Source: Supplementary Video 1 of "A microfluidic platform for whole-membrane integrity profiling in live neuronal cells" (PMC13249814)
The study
The authors build a microfluidic chip with 3D microelectrodes to measure the electrical properties of the plasma membrane of single live cells, and use it on human BE(2)-M17 neuroblastoma cells exposed to different forms of alpha-synuclein.

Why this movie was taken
It illustrates the chip in use. Cells suspended in low-conductivity medium are injected by a pressure pump. The channel holds a field of pillars (the Galton array) and five microcages made of round platinum electrodes (80 µm in diameter, 50 µm tall), which look black. Electric fields can be applied in the cages, including a rotating field with a 90° phase shift between neighbouring electrodes. The images are greyscale transmitted light with no fluorescent marker; the red circle is an added annotation. The view and magnification differ between parts of the movie. The cell treatment, time scale and scale bar for this movie are not stated.

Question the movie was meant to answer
How do individual cells move and behave in the different parts of the chip, in flow and between the electrodes?

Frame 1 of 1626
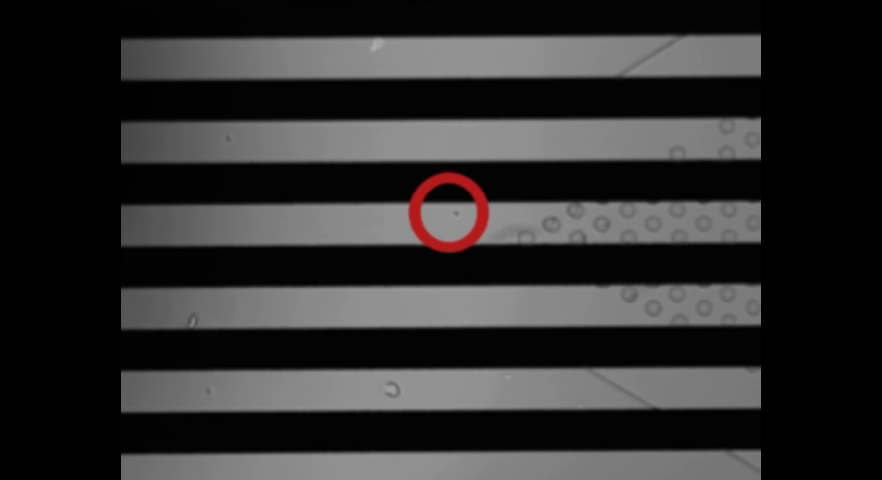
The system is a suspension of single cells, presumably the study's human BE(2)-M17 neuroblastoma cells, which lose their neurite-bearing, attached form when detached and typically round up. Each cell's plasma membrane is a thin, poorly conducting lipid bilayer around an ion-rich, conductive cytoplasm. In low-conductivity medium, an electric field piles charge up at that membrane. In a rotating field, the induced dipole lags behind the field, and the resulting torque spins the cell. How the spin depends on field frequency reports membrane capacitance, which reflects membrane area, folding and thickness, and conductance, which reflects ion leak. This matters because some alpha-synuclein assemblies are known to bind and permeabilise membranes; whether the cells here were exposed to any is not stated.

At this moment the marked cell, a small dark body visible by its own refraction, is in the open channel just upstream of the pillar array, whose posts appear as staggered rings. It probably rides passively on the pumped flow, since suspended cells have no means of swimming, though one frame cannot show motion. The opaque bands, probably electrode leads, will hide cells passing over them. No microcage is in view, and nothing here indicates an electrical response or membrane condition yet.

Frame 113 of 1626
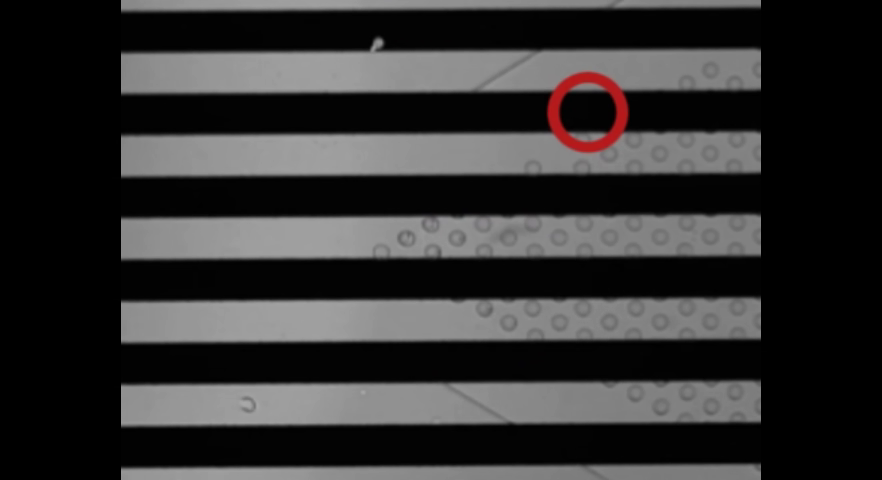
The pumped flow is carrying the marked cell downstream and deflecting it sideways around the leading edge of the pillar array. Measured against the posts, which shift with the moving view, the cell first travels almost straight, then veers as it nears the apex of the wedge and follows its flank. This confirms the earlier inference that it is being transported. Other small bodies keep their positions relative to the posts, so they are probably stuck debris or cells, or lie out of the flow.

The turn probably reflects streamlines fanning out where the channel widens and the pillars resist flow: a small cell in slow, viscous flow has negligible inertia and follows the local fluid. Contact with a post could also nudge it, but no collision is visible. Nor is an electrical force needed to explain the path, though the field's state is unknown. The cell reappears between opaque bands as a similar compact body, then is hidden again under one; nothing here tests its membrane.

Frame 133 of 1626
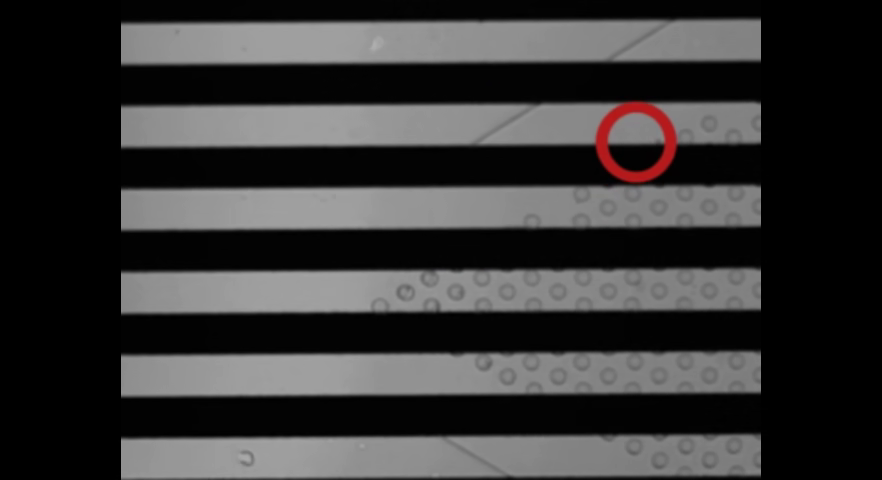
The marked cell is probably still being carried along the flank of the pillar array, with flow turning it outward as well as downstream. The evidence is indirect, because an opaque band hides the cell for most of the interval. Measured against the posts, the annotation tracking it moves downstream about twice as far as it moves sideways, at a fairly steady pace. This continues the earlier deflection and shows no sign that the cell was caught on a post.

The simplest explanation is that the medium keeps taking the less resistant path between the posts and the sloping side wall, and the cell follows it. A hidden brush against a post cannot be excluded. A small dark speck at the band's edge by the end may be the cell re-emerging or the top of a post. The rounded body upstream keeps its place relative to the array, consistent with being stuck. Nothing yet bears on membrane properties.

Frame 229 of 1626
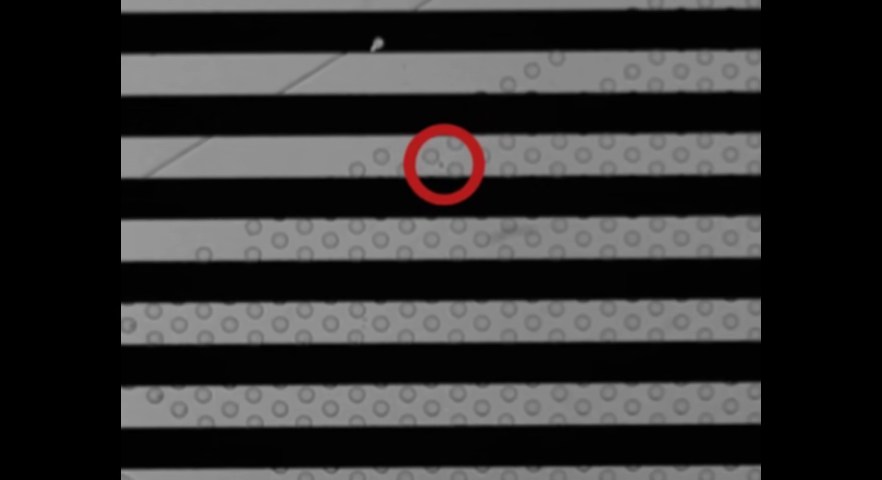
The marked cell has entered the pillar array and is being carried through the gaps between posts, so the flow no longer steers it only around the flank. It reappears from under an opaque band as a compact dark body among the outermost posts, then advances downstream past them. Measured against the posts, the cell gains a little over two within-row post spacings. Its average pace is about half as fast while it passes a post at the band's edge, mostly hidden, as in the later, open stretch. The annotation overshoots and slips back during the hidden part, so it is a poor guide there and the cell itself never clearly stalls. In the open it weaves slightly outward and back around successive posts.

The slower stretch may mean the cell grazed that post or met slow fluid near its surface. The cell looks smaller than the gaps, so it probably need not squeeze or deform. Such small sideways shifts at successive rows, as in a Galton board, would spread cells across the channel, presumably toward different cages. Dark bodies at the leading posts stay put, probably cells or debris caught there. The motion needs no electrical force and says nothing about the membrane.

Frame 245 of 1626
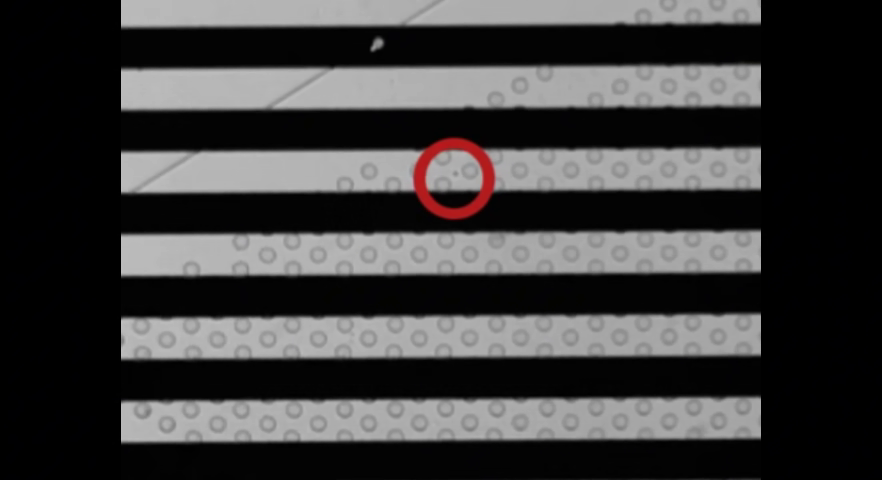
The flow carries the marked cell through one staggered gap of the array and brings it almost head-on toward the next post. Measured against the posts, the cell advances about half a within-row post spacing downstream, with a small outward drift as it passes a post on its inner side. It stays a compact dark body in the open strip throughout, so this step can be followed without the hidden stretches that limited earlier notes. Its progress is continuous, perhaps slowing toward the end, and nothing indicates arrest or sticking.

The outward drift fits a streamline bending around a post, with no rebound needed. Any late slowing would fit the slow fluid just upstream of the next post, where flow must divide. Which side the cell takes there will set its next sideways step. It passes without resolvable deformation, although at this magnification neither its shape nor its spin could be judged, so its mechanics and membrane remain untested.

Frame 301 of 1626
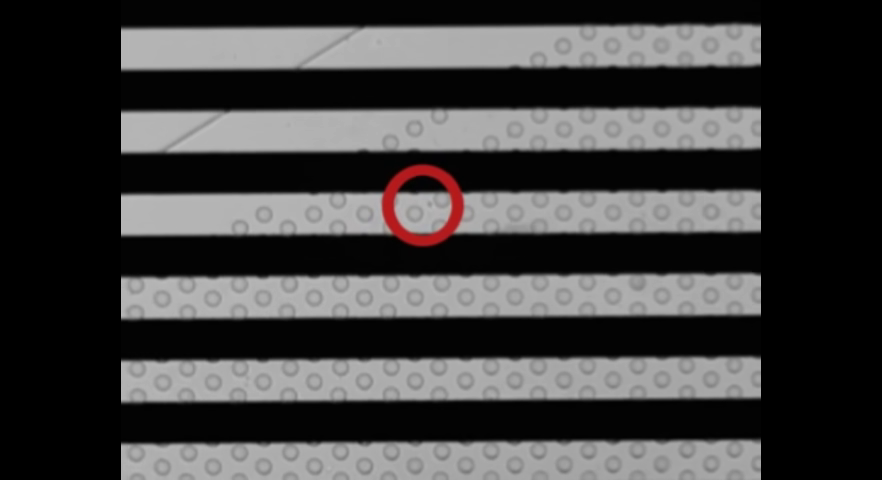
The flow carries the marked cell past two successive posts on opposite sides, so its path weaves through the staggered array. It settles the open question of the last note by slipping round the inner side of the post it was facing, then crosses the gap and passes the next post in that row on its outer side. Measured against the posts, it gains about one and a half within-row spacings downstream and a fraction of a spacing outward, ending near the face of another post.

The cell seems to creep at first and quicken once clear of the first post, which supports slow, dividing fluid upstream of a post better than adhesion to it. A light graze would look similar. Each choice of side probably depends on small offsets from the dividing streamline, which is how such arrays scatter cells. The cell stays compact and moves without arrest, but its membrane is still untested.

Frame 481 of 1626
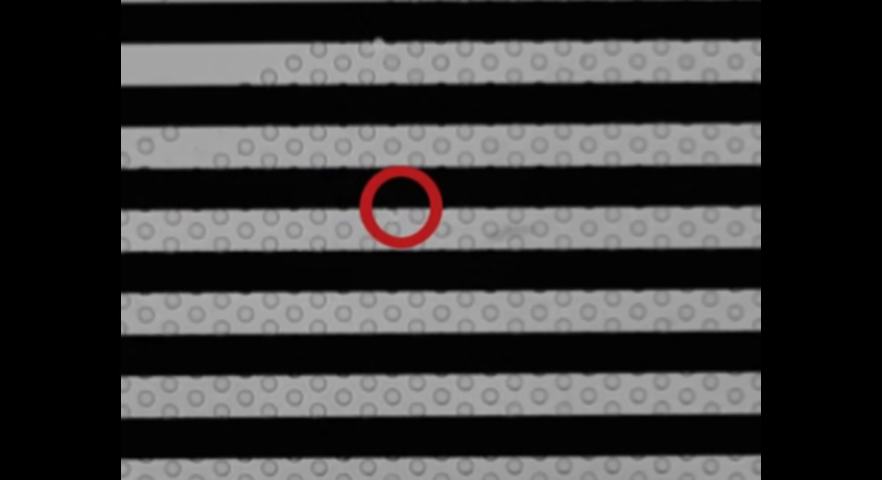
The flow carries the marked cell deeper into the array and, after a slow stretch, moves it faster, showing that the cell has not been lastingly trapped. Measured against the posts, it advances roughly five within-row spacings. It slows at first, slips through a gap between two posts and steps outward by about a quarter spacing, then covers about two thirds of the distance in the second half. Its outward position then barely changes, so sideways dispersal nearly pauses.

That late track is known mainly from the annotation, because the cell runs along or under a band's edge before showing as a compact speck at the end. The staggered posts leave no straight lane, so small weaves are probably hidden. The speed-up may mean that it moved from slow fluid near post surfaces toward gap centres or mid-depth. Brief contact earlier, or a change in pump pressure, could look the same. Its membrane remains untested.

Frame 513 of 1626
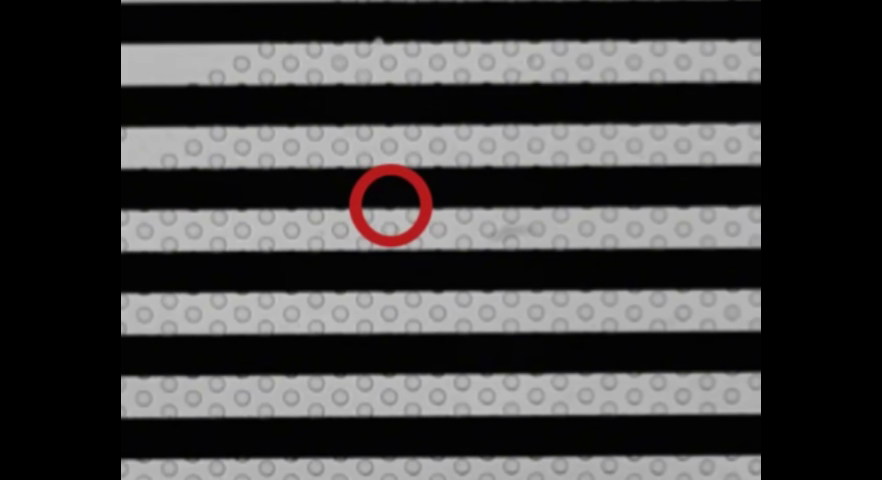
The flow carries the marked cell about one more post spacing through the array without shifting it measurably sideways, so dispersal remains paused. Measured against the posts, the annotation advances a little less than one within-row spacing. It barely moves at first, then returns to roughly the speed seen late in the previous interval. This supports repeated slowing and release over a single fast lane, probably because fluid is slow near a post and quickens between posts. A brief graze or a dip in pump flow would give the same pattern, and the track is approximate because the annotation only loosely marks the cell.

The cell lies along or under a band's edge. A faint speck there lies between two posts early on and, late in the interval, perhaps in the next gap, which fits a free cell better than a stuck one. By the end it cannot be resolved, so its shape, contact and spin remain unknown, and nothing here tests its membrane.

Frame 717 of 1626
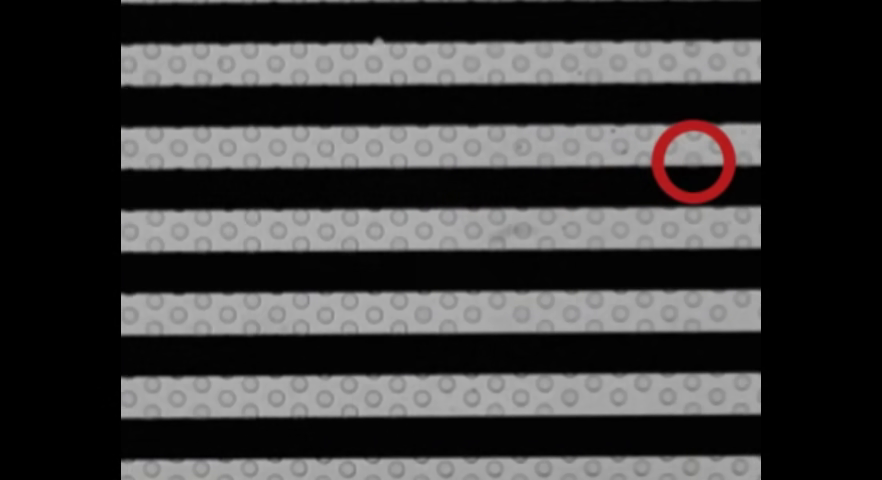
The flow carries the marked cell much farther through the array and moves it outward again, ending the pause in sideways dispersal. Against the posts, which stream past as the view follows, the annotation advances about twelve within-row spacings downstream and about one outward, at a fairly steady pace more than twice that of the previous stretch. The cell is mostly hidden by a band and not resolvable at the end, so this nearly straight course is only the average of a path that must bend round many posts; brief stalls could be missed.

The speed-up may reflect higher pump flow or a move into faster mid-depth fluid. Several small dark bodies farther along keep their places against the posts, so they are probably cells or debris stuck there, showing that passage is not guaranteed. The membrane remains untested.

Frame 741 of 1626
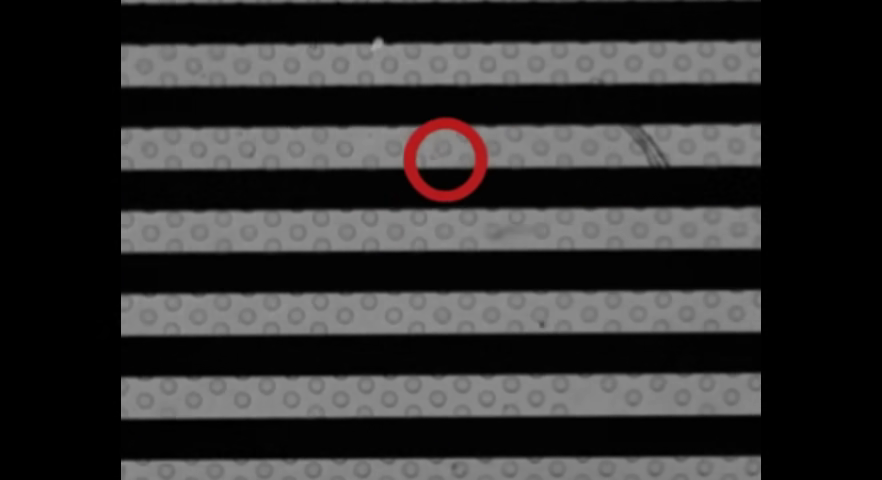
The flow carries the marked cell about two and a half more within-row post spacings through the array, with little net sideways shift, so dispersal slows again. Against the posts its progress is fairly continuous, at a pace similar to or somewhat above the last interval; its backward jump in view near the end is only the view panning faster. The cell emerges from the band's edge as a faint compact speck and weaves slightly around successive posts, directly supporting the small bends that were hidden earlier. It ends close to the upstream side of another post.

This fits a cell following streamlines that split and rejoin around posts, with opposite deflections largely cancelling; light contact cannot be excluded. Small dark bodies in the array still keep their places, probably stuck. Curved dark strands come into view farther downstream, perhaps fibre debris that could snag cells, but the marked cell has not reached them. Its membrane remains untested.

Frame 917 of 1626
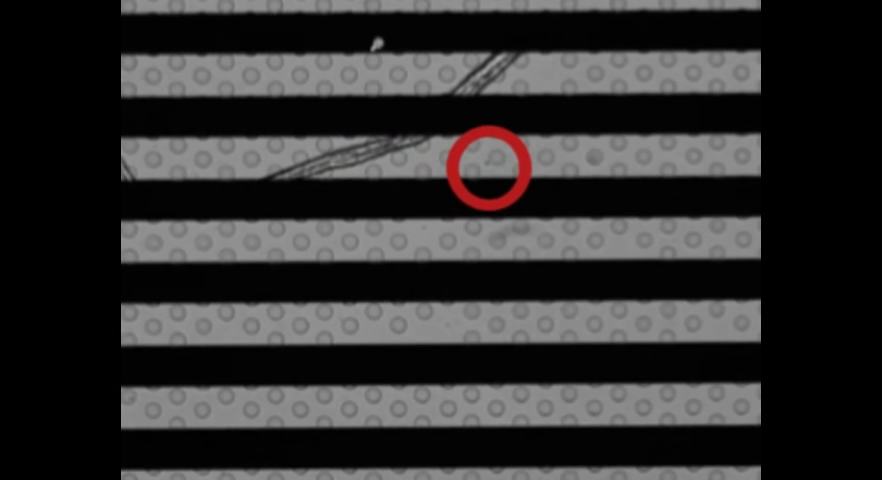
The flow carries the marked cell past the curved strands without snagging it. Measured against the posts, it advances about eleven to twelve within-row spacings at a nearly constant pace, perhaps slightly slower at the end. It drifts a fraction of a spacing to one side, then returns, so net dispersal is close to zero. The cell is briefly lost against each strand and reappears beyond as a compact speck, finishing just upstream of another post.

Fibres in its path would be expected to slow or deflect it, so they probably lie at another depth or outside the channel. Brief contact is not excluded. The even pace suggests steady pumping and no prolonged adhesion, while the cancelling deflections fit streamlines weaving around posts. Membrane properties remain untested.

Near the end the bands shift across the view together with the posts, which supports their reading as on-chip electrode leads.

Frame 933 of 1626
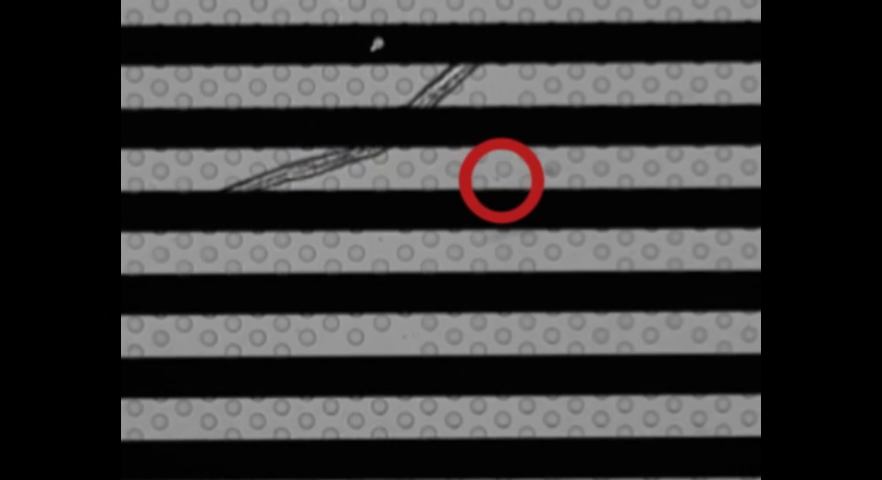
The flow carries the marked cell through almost exactly one repeat of the array, from just upstream of one post to the matching place beside the next. Measured against the posts, it advances slightly more than one within-row spacing with almost no net sideways shift, at the same average pace as the previous stretch. The cell stays visible as a compact speck and takes the narrow gap between two staggered rows, bending slightly. It appears to creep at first, quicken between posts and slow again near the next one, which supports the slow-near-post, fast-in-gap pattern suggested earlier, though the changes are small.

This repeating path suggests that deflections at successive posts nearly cancel, probably because the cell keeps to one streamline. A larger, diffuse dark body ahead stays fixed beside a post, probably a stuck cell, clump or debris. The marked cell is now about one spacing from it; no contact is visible. Its membrane remains untested.

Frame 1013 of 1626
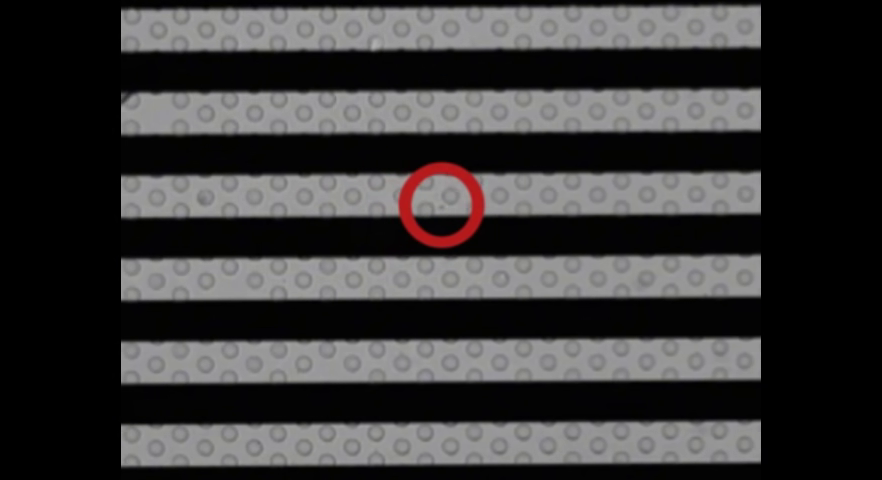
The flow carries the marked cell past the stuck body ahead of it and on along the same narrow lane, without capture. Measured against the posts, the cell advances about six within-row spacings, roughly the pace of the previous stretch. It draws alongside the body early in the interval and leaves it nearly five spacings behind. The body keeps its place at its post, so the two neither adhere nor visibly disturb each other; the cell probably passed through the open side of the gap, or at another depth.

The cell passes each successive post on the same side, bending slightly around it, with almost no net sideways shift. This strengthens the single-streamline reading: here the staggered posts act less like a random Galton scatterer and more like a regular array in which a small particle's deflections cancel. Steady progress argues against prolonged sticking, though brief grazes remain possible. The cell is only a compact speck, so its spin and membrane remain untested.

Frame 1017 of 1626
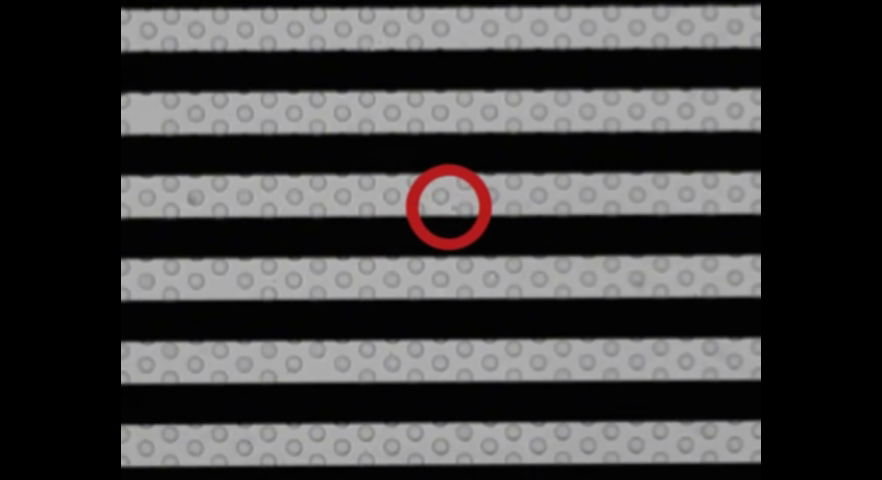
The flow carries the marked cell across the space between two consecutive posts of one row, past the flank of a staggered post in the neighbouring row, and almost head-on to the next post. Measured against the posts, it gains about half a within-row spacing with no clear sideways shift. Most of that advance comes early, as the cell passes the staggered post; it then slows close to the upstream face of the next one.

This fits the slow-near-post, fast-in-gap pattern of earlier notes: fluid speeds up where posts pinch the flow and nearly stagnates where it must divide. Light contact with the post is possible because the cell's edge and the post's rim can hardly be separated here, but lasting adhesion is not shown. The cell must still bend around this post, so its next side step is undecided. The whole field brightens evenly, so this is not a membrane response.

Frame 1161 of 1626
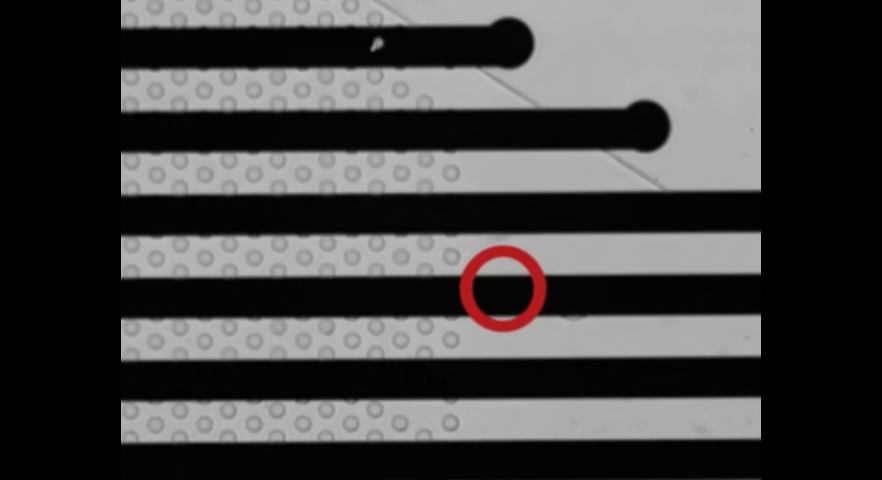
The flow carries the marked cell out through the downstream end of the array and into open channel, so passage through the posts is complete without capture. It creeps at first, gaining about one within-row post spacing, then speeds up to roughly two and a half spacings over the same time near the exit. Sideways it crosses about two spacings, slipping under one band, reappearing as a compact speck between posts, then going under the next. Past the last posts its course straightens.

This ends the straight lane of earlier notes, which was evidently local. The shift is directed away from the side wall, which slants inward here, so the narrowing channel probably squeezes streamlines together and speeds the fluid, focusing cells toward the middle. A chance post-by-post deflection could add to it.

Two bands end in rounded tips beyond the wall, supporting on-chip leads. No microcage is recognisable; the cell is hidden at the end, and its membrane remains untested.

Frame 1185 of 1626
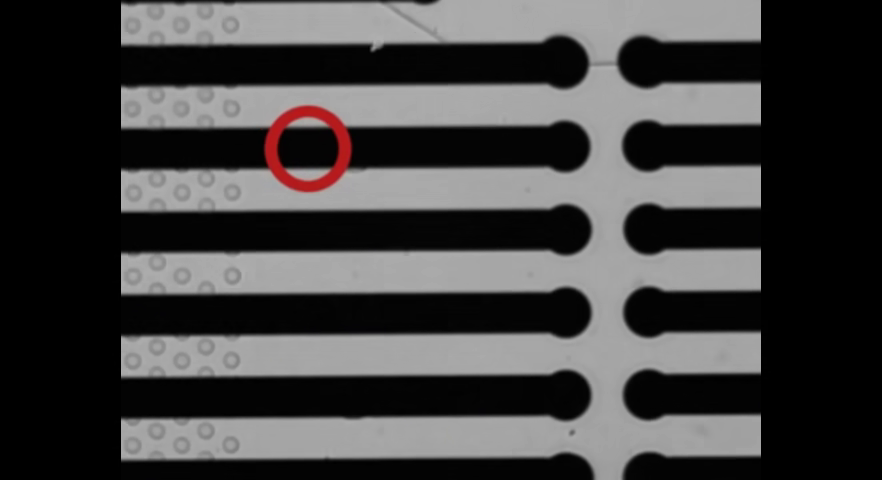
The marked cell slows sharply after leaving the array and probably creeps across the open channel toward the microcages, but a lead hides it throughout, so the track rests on the annotation. Against the last posts, the annotation gains about half a within-row spacing with a slight drift away from the side wall, compared with roughly two and a half spacings over the same time near the exit; its apparent retreat is the view panning. Losing the pinch between posts should slow the medium only modestly, and the channel is narrowing, so a fivefold drop points rather to reduced pump flow. Contact with the floor under the lead, or imprecise marking, could look the same.

The leads prove to end in two facing columns of rounded electrodes. Six rows would enclose five cages, matching the stated number. The cell's lane points at the electrode shared by two neighbouring cages, about five spacings ahead, so the dividing flow will probably steer it into one of them. A bump on the lead's edge ahead stays fixed to the chip, probably stuck material. No field response is visible, and the cell's membrane remains untested.

